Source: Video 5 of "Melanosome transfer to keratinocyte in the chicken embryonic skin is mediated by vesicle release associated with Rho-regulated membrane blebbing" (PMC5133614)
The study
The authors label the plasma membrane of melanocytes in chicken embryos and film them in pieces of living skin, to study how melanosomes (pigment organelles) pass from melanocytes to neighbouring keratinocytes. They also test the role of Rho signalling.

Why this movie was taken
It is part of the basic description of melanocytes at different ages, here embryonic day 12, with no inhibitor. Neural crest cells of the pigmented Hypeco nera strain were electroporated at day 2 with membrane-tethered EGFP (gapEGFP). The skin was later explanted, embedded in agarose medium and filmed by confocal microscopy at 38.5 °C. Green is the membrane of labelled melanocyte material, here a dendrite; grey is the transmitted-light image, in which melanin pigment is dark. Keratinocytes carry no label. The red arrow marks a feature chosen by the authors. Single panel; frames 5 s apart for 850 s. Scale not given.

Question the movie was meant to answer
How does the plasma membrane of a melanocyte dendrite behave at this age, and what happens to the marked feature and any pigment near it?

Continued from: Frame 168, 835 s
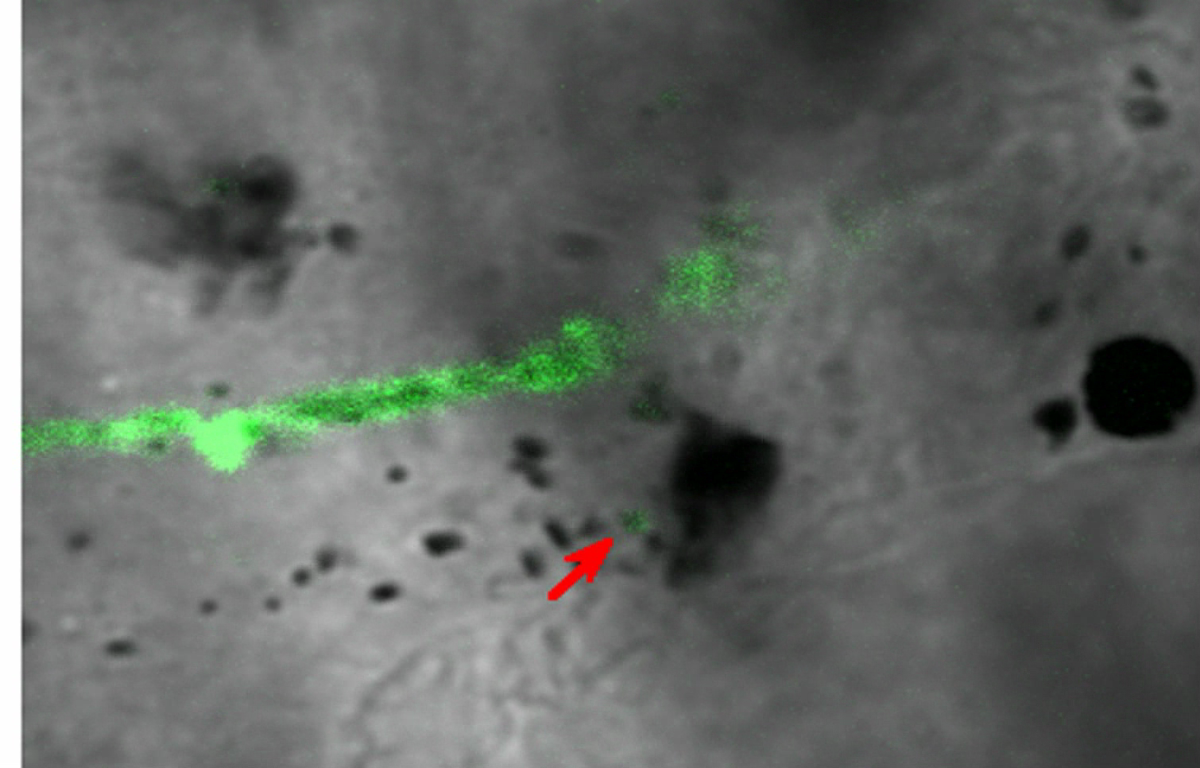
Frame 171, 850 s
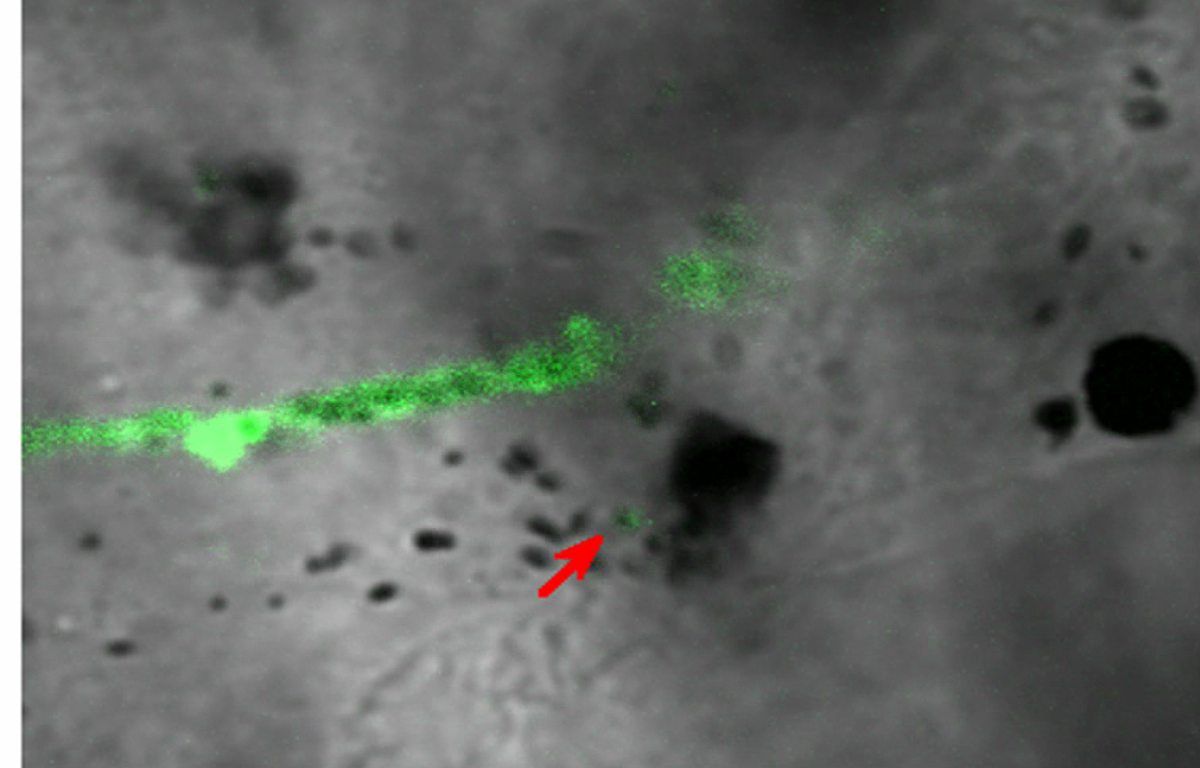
The shed packet ends the movie intact and almost stationary near the large pigment cluster, still carrying gapEGFP around a dark core about 400 s after release. Nearby granules keep moving: one below the shaft travels about three of its own diameters toward the pigment around the packet, and others spread into a row from the cluster above the dendrite. Granules elsewhere stay put, so this is local movement, probably cytoskeletal transport or cell-surface motion, rather than tissue drift.

The dendrite keeps remodelling without a second release. Its strongly labelled underside lobe broadens along the shaft from 840 s, and the melanosome at its base stays beside it as a round, dark-centred compartment rather than entering the lobe. The stub beyond the neck persists, while the distal link stays too faint to judge continuity.

Overall, this day-12 dendrite blebs repeatedly, loads melanosomes into two buds at the marked site, resorbs the first, draws the second back once, and then sheds its pigment in a membrane-bound packet from the side of the shaft. That is direct support for transfer by shed packets up to release; uptake by a keratinocyte remains unproven here.

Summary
A melanocyte makes melanosomes, moves them into its dendrites and passes them to keratinocytes. Here, a day-12 dendrite remodels its membrane throughout while melanosomes move inside it. At a marked site beside a narrow neck, a first bud forms by 110 s with a melanosome inside, and both are back in the shaft by 200 s. A second bud appears on the opposite side by 235–240 s as another dark granule slides into it, and holds that granule until 375 s. The granule is drawn back by 380 s, leaving a tag of membrane; at 425 s a granule re-emerges into this stub, which stretches by 435 s and separates by 440 s as a gapEGFP-labelled packet with a dark core. The packet reaches nearby pigment granules by 505 s, pauses, advances again at 670–725 s and ends near the large pigment cluster at 850 s, still labelled. Other lobes rise and sink, often within a minute or two, without visible release. This rhythm fits blebbing, in which pressure from actomyosin contraction pushes out weakly attached membrane and a new cortex later retracts it over one to two minutes [PMC4632591], but neither actin nor myosin was imaged. The authors' own legends report less blebbing when Rho or its kinase is inhibited at day 9. Stretching before release, and rounding after it, suggest a pulling force from the dendrite or a neighbouring cell.

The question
The movie answers most of the question. It shows clearly that the dendrite membrane buds repeatedly, that most buds are resorbed, and that the marked site sheds one packet from the side of the shaft. The key frames are 100–200 s (first bud, loaded and resorbed), 210–375 s (second bud, loaded), 380–440 s (withdrawal, re-emergence and separation) and 440–850 s (persistence among pigment). A fine tether outside the focal plane remains possible, though the packet's later independent travel argues against a lasting one. The packet very probably contains a melanosome: its centre blocks transmitted light, is about as wide as nearby granules and travels with the label for the rest of the movie, whereas a labelled body without pigment blocks none. The authors' legend says the same. Entry into a keratinocyte is unproven, because that cell carries no label.

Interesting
First, pigment goes in and out of buds before one is released. A melanosome enters the first bud and returns; the second bud's is drawn back once before release. Other lobes carry no visible pigment. Loading and scission may therefore be separate steps, with release needing tension or pinching as well as cargo. Confidence is high that granules enter and leave, low for the cause. Imaging actin and myosin reporters with gapEGFP and a melanosome marker, then locally inhibiting myosin, would test this.

Second, the packet moves in bouts while neighbouring granules take different paths. It may be carried by a keratinocyte's cytoskeleton, inside or at its surface. Confidence is high for separate movement, low for uptake. A keratinocyte membrane label, three-dimensional imaging and microtubule or actin disruption would help.

Third, faintly labelled dark granules lie outside the dendrite from 0 s and resemble the late packet. They may be earlier packets. Both they and the packet lose about half of their label, but the dendrite dims as well, so bleaching or focus may explain the fading, and loss of melanocyte membrane is not shown. Confidence is moderate that they are earlier packets, low for membrane breakdown. Long volumetric tracking, or correlative electron microscopy, would show whether membrane still surrounds pigment.

